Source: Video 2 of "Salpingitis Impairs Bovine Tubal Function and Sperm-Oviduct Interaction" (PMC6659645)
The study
The authors collect oviducts from cows right after slaughter, grade them as healthy or as mildly, moderately or severely inflamed, and compare tissue structure, ciliary beating, particle transport and sperm behaviour.

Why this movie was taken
It is the healthy control for live imaging of the epithelium, and the paper also cites it for ciliary beat frequency, which is calculated from changes in grey shade as cilia beat. A piece of ampulla from a cow in diestrus was cut open lengthwise, pinned in a dish and kept at about 37.5 °C. Single grey-scale panel, bright-field, upright microscope with water-dipping objective (40x for beat-frequency recordings); no stain or fluorescent marker, so grey level is only optical contrast. No sperm or beads are mentioned for this movie. The epithelium contains ciliated and secretory cells; no structures are labelled in the frames. The printed clock runs from 0 to 9.978 s. Recordings for beat frequency were made at 100 frames/s; the file has 301 frames, some of them repeats. No scale bar is visible.

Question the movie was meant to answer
How are the cells of a healthy ampulla arranged at the surface, and what motion, if any, is seen there?

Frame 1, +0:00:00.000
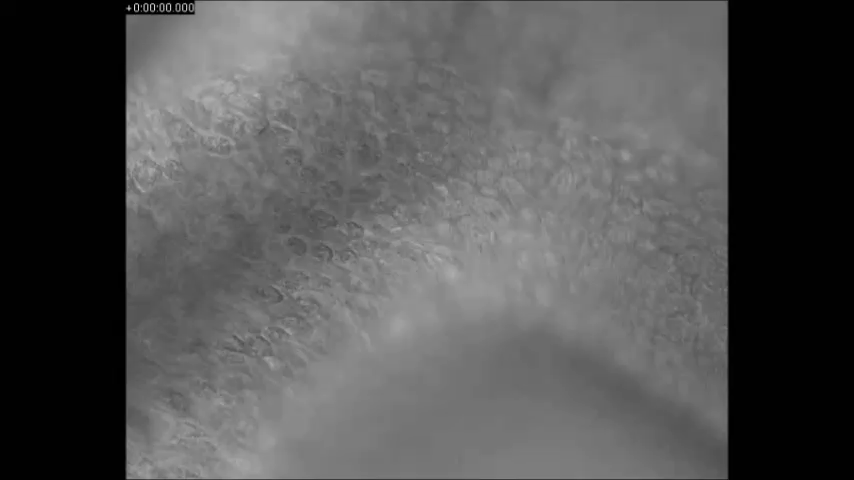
The lining of the cow's ampulla is a folded, single-layered epithelium, mostly of ciliated and secretory cells, that serves as both conveyor and nursery for eggs and early embryos. From other work, each motile cilium bends as dynein motors, fuelled by ATP, slide its microtubule doublets. Neighbouring cilia beat in coordination to drive fluid, mucus and the egg-cumulus complex toward the uterus, while secretory cells supply the fluid. In the bovine luteal phase, which includes diestrus, secretory cells tend to bulge between the ciliated ones. This healthy piece sets the baseline for inflamed oviducts: is the cell sheet intact, and do its cilia beat, producing flickers in grey level from which frequency is calculated?

At time zero, the epithelium appears as a closely packed, continuous mosaic of small rounded to oval cell outlines over curved mucosa, probably the crests and flanks of folds, since only a band is in focus. Some cells have sharp rims and granular or streaky surfaces, which could be ciliary tufts or apical granules and protrusions; without a marker, I cannot assign cell types. I see no obvious gap or denuded patch in the focused band. One frame cannot show whether the cilia are beating.

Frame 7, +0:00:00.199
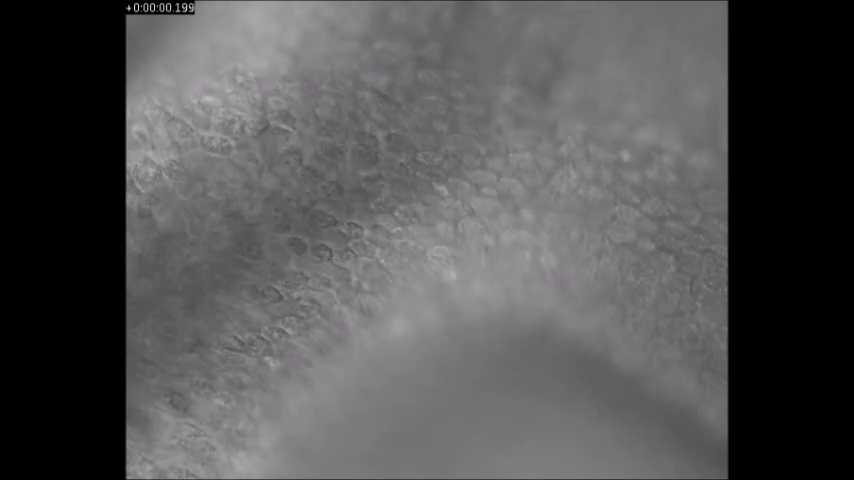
The epithelium holds its cells still while the layer at their surface appears to move, as expected if cilia are beating over a firmly joined sheet. The sharply rimmed oval cells on the fold flank keep their places, shapes and neighbours across 0.2 s. Over the adjoining fold crest and far flank, by contrast, fine streaks change from moment to moment beside smooth cell outlines.

Probably, ciliary tufts swing through their strokes and alternately cover and uncover the cell apices beneath. In healthy bovine ampulla, published beat rates average about 17 to 20 per second (PMC4832340), which would fit three or four beats into this interval. The recording itself gains fine detail through these first moments as its compression settles, so part of the new streaking is not biology; the local rearrangement, with steady flank cells beside it, is the better evidence. No repeating cycle, beat direction or travelling wave can be read yet, and the still, rimmed cells cannot be called secretory on this evidence alone.

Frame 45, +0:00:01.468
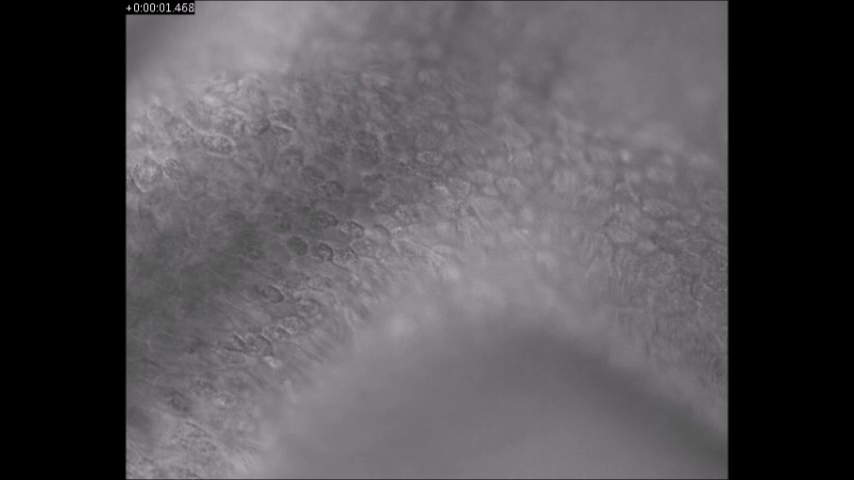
The epithelium keeps its surface in rapid, rhythmic motion while the cells beneath stay anchored, which makes ciliary beating the clear best reading. Over about 1.3 s, fine, roughly parallel streaks come and go over the fold crest and far flank. At the upper edge of the near flank, a bright tuft-like patch flickers in grey level at about 19 to 20 cycles per second, and a second patch farther along that edge at about 26. These fit rates published for healthy bovine ampulla, around 17 to 20 per second on average (PMC4832340), so ATP-driven dynein is evidently still at work in the excised piece. The cells just below do not shift, so the sheet is neither drifting nor contracting.

The rimmed oval cells keep their granular texture throughout and flicker far less than the patches, so those granules are unlikely to be beating cilia. They are more probably contents or fixed projections of non-ciliated, perhaps secretory, cells. Such cells lying among moving tufts would give a mixed mosaic, with fluid-makers beside fluid-movers. A faint, blurred body also slides out over the unfocused recess beside the crest at about 0.65 s, a first slight sign of moving fluid. Stroke direction remains unread.

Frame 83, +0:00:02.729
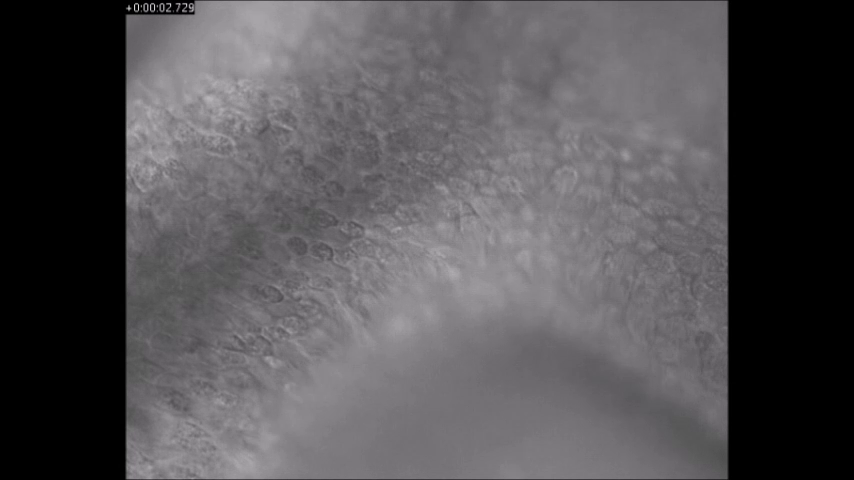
The ampulla's surface layer keeps beating without lasting displacement of the sheet, and at the upper edge of the near flank the motion can now be seen partly in profile. A slender projection stands out toward the lumen at about 1.67 s and is gone by 1.90 s, with fainter, differently shaped extensions at about 2.1 and 2.3 s. The granular, rimmed cells just below hold their places and shapes throughout. These are probably ciliary tufts caught at different points of their strokes: the shafts rise and fold while their basal bodies stay fixed in the cell apex. Mucus strands could look similar, but would be more likely to drift away than to reappear at one site about 20 times per second.

The fluid above the fold is moving too. Between about 2.57 and 2.70 s, a blurred, rounded body, probably a loose blood or shed cell, leaves the crest and travels out over the deep, unfocused recess, covering some four to five cell widths. Cilia may drive this flow, but a bath current would look the same.

On the far flank, smooth oval outlines now show where parallel streaks lay at 1.47 s. Patchy veiling would fit neighbouring tufts beating out of phase, though this does not establish a metachronal wave.

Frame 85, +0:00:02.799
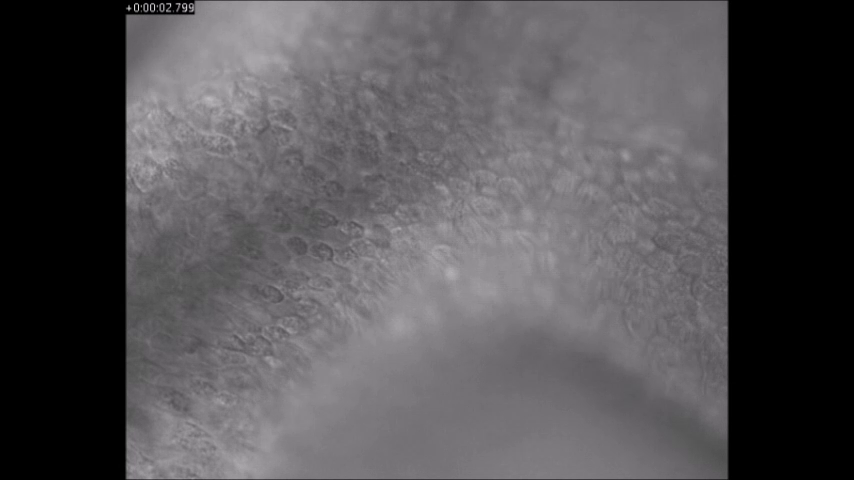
The epithelium's surface layer reorganises within 70 ms while the cells beneath stay put, a pace that fits beating at about 20 per second, where one cycle takes some 50 ms. Over the fold crest, a ring-like outline and a pointed projection give way to fine streaks by 2.768 s, and by 2.799 s different smooth ovals show in their place. Beside the paired rimmed cells on the near flank, a smooth, rounded cell apex also comes into view where streaks lay. The rimmed cells keep their positions and granules, so a tuft probably swung off its neighbour's surface. At this rate, 70 ms spans a little over one full beat.

At the upper edge of the near flank, the bright granular patch barely alters over the first 39 ms, then loses much of its texture in the next 31 ms. This need not mean a slow phase followed by a fast one: 39 ms is about four fifths of a beat, so the tuft may simply have come back near its earlier posture before being caught at a different one. The asymmetry between effective and recovery strokes therefore cannot be read here.

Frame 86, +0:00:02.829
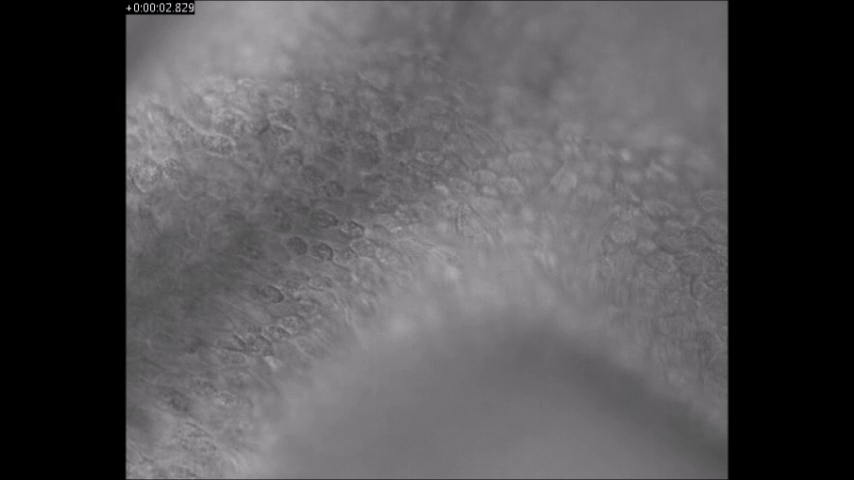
The ciliary layer has moved on again within 30 ms, and one cell apex seems to have been covered, exposed and covered once more. The smooth, rounded apex that had just appeared beside the paired rimmed cells is now largely lost under fine streaks, while the pair keep their rims and granules. A neighbouring tuft has probably swept back over it, making a back-and-forth motion more likely than mucus drifting past. The sequence fits within about 100 ms, time for roughly two beats at the 20 or so cycles per second already seen along the near flank, so at least one sweep may have passed unseen between the moments shown. Which of them was the effective stroke and which the recovery stroke remains unknown.

At the upper edge of the near flank, the bright veil has shifted and a granular cell beneath shows a clearer outline in its old position. Over the crest, small ovals and a short dark line replace the earlier streaks. These simultaneous changes do not reveal a wave direction.

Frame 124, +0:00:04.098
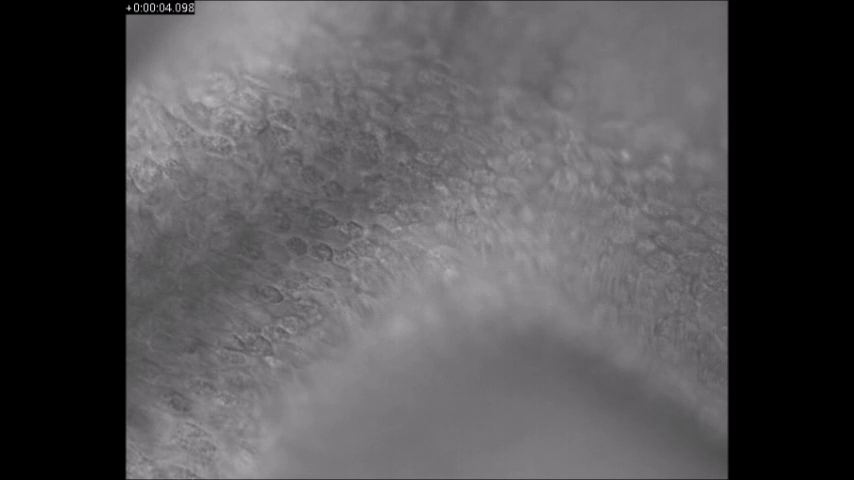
The epithelium sustains its surface motion for another 1.3 s without shifting the cell sheet, which fits cilia still supplied with ATP and anchored in living cells. At the upper edge of the near flank, a bright curved outline stands toward the lumen at about 3.67 s, is fainter at 3.90 s, and gives way to fine streaks by 4.10 s. The granular cells just below keep their rims and places. Brief projections appeared along this same edge earlier, so the recurrence favours attached, beating tufts over passing mucus. The arc could also be the rim of a bulging apex, alternately veiled and exposed by neighbouring cilia.

Grey level over this edge still cycles at about 19 per second, and at about 26 farther along it, each patch keeping the pace it had earlier. The tuft therefore completes some 25 beats in this interval. Different but steady rates suggest that each tuft beats at its own pace rather than following one rhythm across the fold.

On the far flank, parallel streaks are again prominent beside cell outlines that remain visible. No cell is seen to detach, and no strand crosses the field.

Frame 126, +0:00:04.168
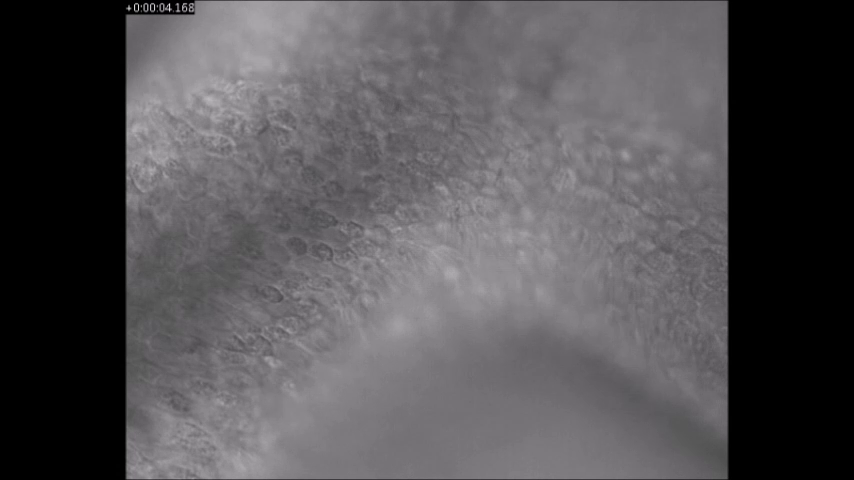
The ciliary layer reorganises again within 70 ms, and on the far flank one set of cilia probably bends out of the orientation in which its shafts showed as parallel lines. Those streaks persist with small changes for the first 41 ms, then largely fade in the next 29 ms, leaving a softer texture beside cell outlines that stay in place.

Near the crest, a streaked patch first spreads, then condenses into a compact, rounded patch with short internal stripes. It is probably a tuft on a single ciliated cell, seen more nearly end-on as its shafts fold, though a ridged apex exposed beneath is possible. A bright spot nearby and the rimmed near-flank cells hold still, arguing against drift of the whole tissue.

The slow-then-fast pattern resembles that seen around 2.8 s and has the same likely cause: at 20 or so beats per second, 41 ms is most of a cycle and 29 ms little more than half of one. Cilia can look unchanged after the first step because they have nearly come round again, and changed after the second because they have not. No stroke asymmetry or wave direction can be read from it.

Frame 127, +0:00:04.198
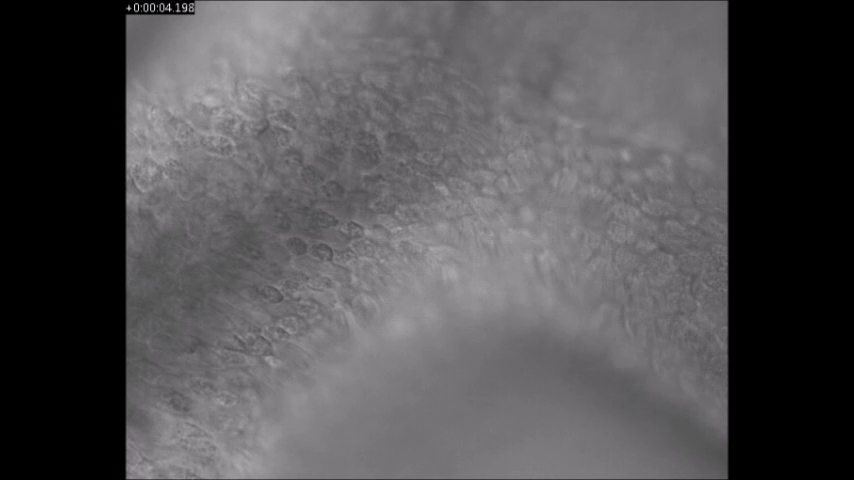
The ciliary layer at the upper edge of the near flank probably sweeps off the cells beneath it, exposing their surfaces within 30 ms. The bright, bumpy veil there thins and breaks up, leaving a granular, rounded cell more clearly outlined and a few fine lines reaching toward the lumen. The rimmed granular cells just below, and the short dark boundary between two of them, do not move. A similar uncovering occurred along this edge at about 2.83 s, so its return favours tufts rooted in the sheet over passing mucus.

Toward the crest, smooth oval apices now show where the surface was finely textured. On the far flank, by contrast, elongated streaks become sharper in places. Neighbouring tufts are therefore probably at different stroke phases. At this edge's rate of about 20 beats per second, 30 ms covers some 0.6 of a beat, so the uncovering is probably a single stroke or a little more; it does not show a wave direction.

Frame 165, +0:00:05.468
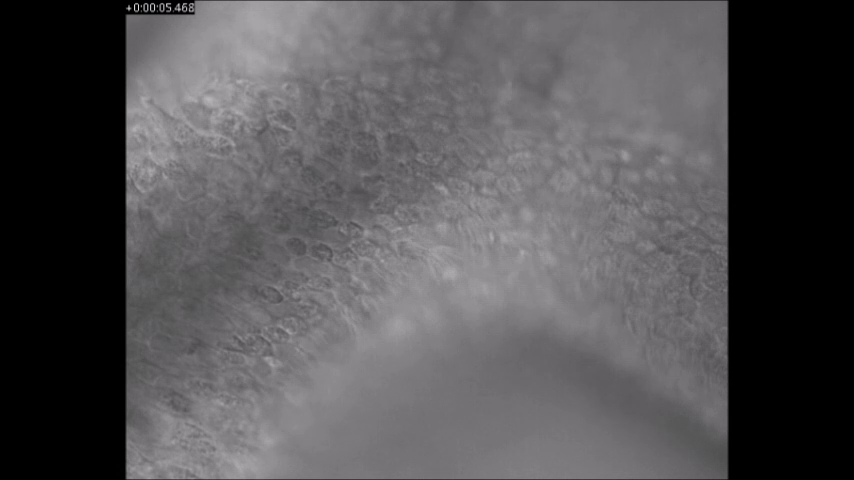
The epithelium keeps beating at its surface for another 1.3 s, and one probable ciliary tuft returns to similar postures at a fixed site, which is stronger evidence for attached, reversing motion. Above the bright granular cells at the upper edge of the near flank, the veil lies low and bumpy at 4.41 s, shows upright streaks at 4.64 s, stands as a rounded tuft at 5.04 s and is low again by 5.27 s. The granular cells and the short dark boundary beneath it stay put, so the sheet itself is not contracting or drifting.

These postures are samples of a much faster cycle: the grey level over the tuft repeats about 20 times per second in this interval, so four or more beats pass between them.

Farther along this edge, a hooked outline at 5.04 s gives way to a straighter, slender projection with a bright tip by 5.47 s. It could be a bundle of cilia changing its bend, although its base merges with a fixed cell rim, so part of the line may be membrane or a mucus strand tethered there. Stroke direction is still not shown.

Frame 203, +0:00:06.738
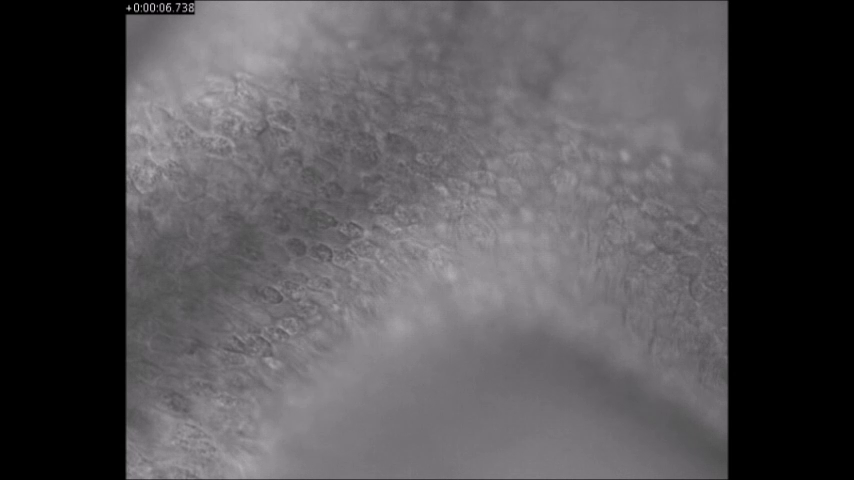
The epithelium now shows more plainly what its surface motion may do: move the fluid above it. A small, smooth, sharply outlined body, about the size of the rimmed cells or slightly smaller, comes in from the lumen beyond the upper edge of the near flank at about 5.64 s, crosses the edge and blurs out over the flank by 5.74 s. A second sighting, perhaps of the same body, leaves the crest at 5.91 s and moves out over the deep recess by 5.98 s, passing through focus as a clear ring. Both travel across the fold from the near-flank edge toward the recess, the way the body at 2.6 s went, at roughly 35 cell widths per second. The cells beneath stay put and no gap is left, so this is probably a loose blood cell or shed cell carried by flow. A shared direction argues against random drift but cannot separate ciliary drive from a current in the bath.

Along that edge, the tuft lies low until about 6.1 s, stands as a tall, hooked projection at 6.54 s and is lower again by 6.74 s, again over fixed granular cells, supporting rooted cilia. Of the slender projection noted at 5.47 s, the inner curved part persists along its granular cell, so that part is more likely membrane than cilia; only the outer end fades.

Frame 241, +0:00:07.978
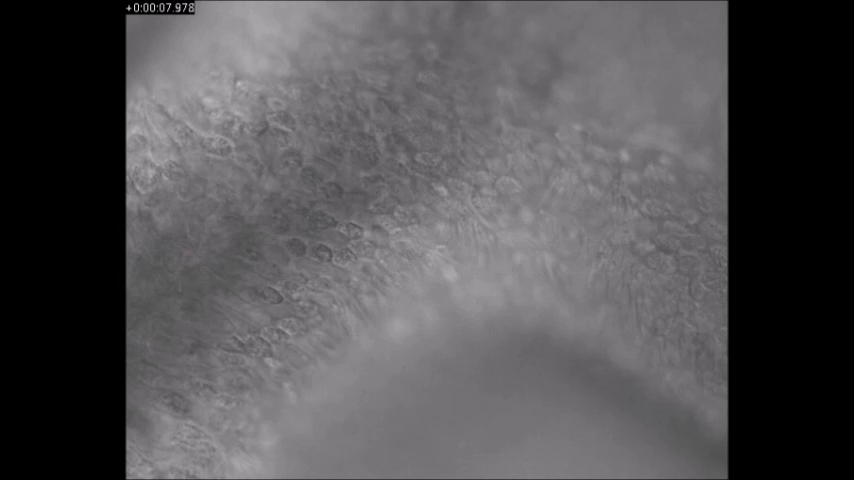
The fluid above the epithelium keeps moving, and in the direction already seen. A blurred body heads out over the deep recess between about 7.38 and 7.51 s. Another enters the lumen outside the far flank at 7.55 s, sharpens at 7.58 s into a rimmed, rounded outline about one cell wide, then darkens and blurs as it passes over the far flank until about 7.7 s. Both are probably loose blood or shed cells, and both travel roughly parallel to the earlier bodies, at some 35 to 45 cell widths per second. The change from bright to dark suggests that the second one also shifts in depth.

In other bovine ampulla explants, beads moved at about 127 µm/s, toward the uterus (PMC4832340). Unless these cells are only 3 to 4 µm across, the bodies here go faster, so a bath current may add to ciliary drive; without a scale or the tissue's orientation, neither the speed nor the uterine direction is settled. The sheet stays put.

At the upper edge of the near flank, the tuft is full and rounded at 6.91 s, a low bright arch at 7.38 s and fine upright streaks at 7.81 s, all above the same fixed granular cells. Beside the crest, fine parallel lines now sharpen where smoother outlines lay, fitting continued beating of rooted cilia.

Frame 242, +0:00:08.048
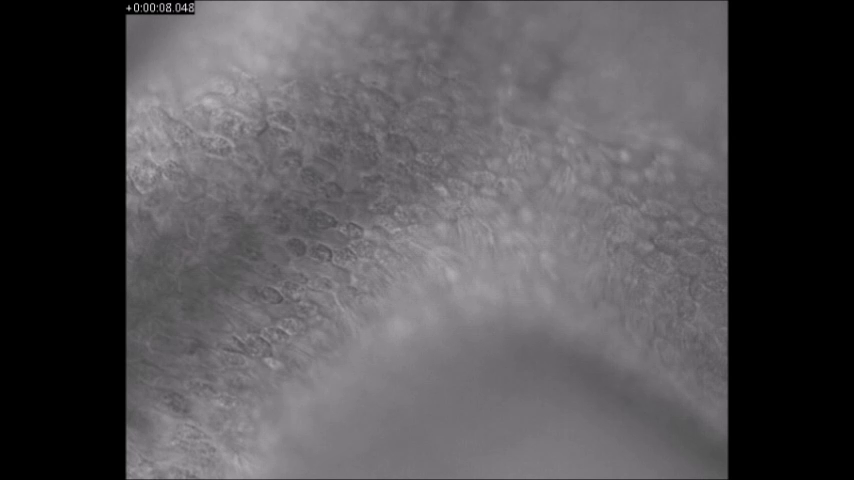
The ciliary layer rearranges within 70 ms on both flanks, uncovering many cell apices at once while the sheet stays still. On the far flank, most of the dark, parallel streaks fade and rounded cell outlines show where they lay. Near the crest, smooth ovals replace fine texture, though some streaks persist beside them. Probably the tufts have swung off these apices, with more than one beat passing between the two moments at 20 or so beats per second. The granular, rimmed near-flank cells and the short dark boundary between two of them keep their sharpness and places, which argues against a focus shift.

At the upper edge of the near flank, the coarse, bright veil gives way to thin, arched outlines over a clearer granular cell; these may be bent shafts or the rim of a bulging apex.

The contrast shows why grey-level frequency measurements are made over ciliated cells: the tufts flicker several times more strongly than the steady granular cells beside them. These two moments show no wave direction.

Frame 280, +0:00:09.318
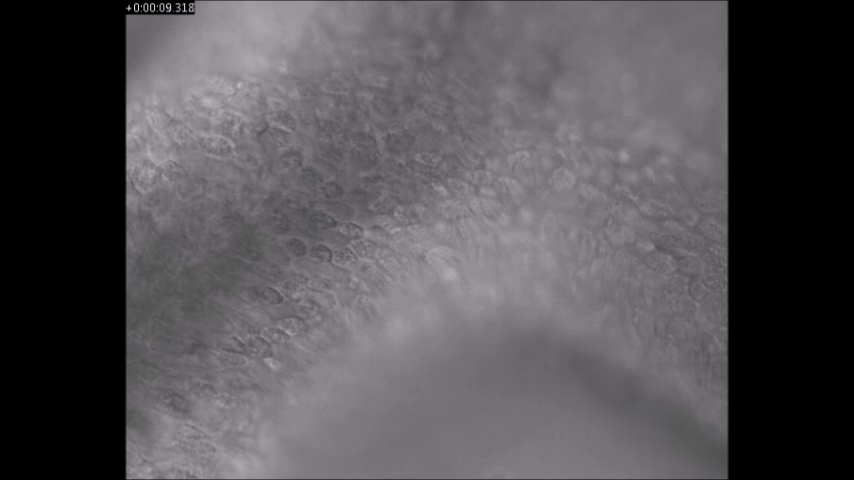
The epithelium keeps its cilia working for another 1.3 s, and several more free bodies pass through the fluid above it, all in the established direction. One, small, dark and rounded, comes through the lumen outside the far flank at 8.25 to 8.35 s, and another follows a similar path at about 8.92 to 9.02 s. At 9.18 to 9.28 s, two blurred bodies travel side by side out over the deep recess. These are probably loose blood or shed cells. Their nearly parallel paths, at roughly 30 to 45 cell widths per second, show a sustained one-way flow over the fold. Ciliary beating could drive it, but nothing here separates that from a bath current.

At the upper edge of the near flank, a thin projection stands upright at 8.25 s and gives way to lower, rounded or bumpy outlines, while the granular cells and the short dark boundary below stay fixed. The curved line along its granular neighbour lengthens and shortens only at its outer end, supporting a fixed membrane rim with a moving tuft beside it.

Fine streaks now cover much of the lower far flank, where outlines showed at 8.05 s, so tufts have probably swung back over those apices many times. I see no new gap in the sheet.

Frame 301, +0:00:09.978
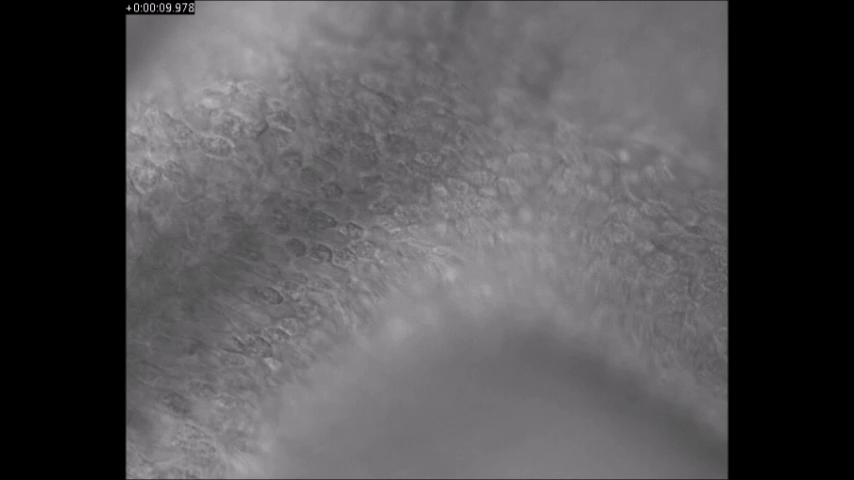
The epithelium ends the recording as it began, with living cilia beating over a sheet of cells that holds its place to within a small fraction of a cell width. At the upper edge of the near flank, the tuft lies as a low, bumpy veil at 9.32 s, fans into upright streaks at 9.85 s and is a low, bright arch again by 9.98 s, while its grey level still cycles at 19 to 20 per second. The granular cells and the short dark boundary beneath it never shift, so the fan is best read as shafts rising and folding on fixed bases. The curved line beside its granular cell again reaches farther toward the lumen at 9.85 s and then shortens, while its inner part stays put.

One more small dark body crosses the recess beside the far flank from about 9.48 to 9.65 s, again moving away from the crest, so the one-way flow persists; its driver remains open.

Over ten seconds, this healthy ampulla shows a closely joined mosaic of steady, granular, perhaps secretory cells among tufts scattered over both flanks, with no gap opening in the focused band. Individual tufts keep rates of about 19 to 26 cycles per second, and their rhythms match only over one or two cell widths, so no wave across the fold is apparent.

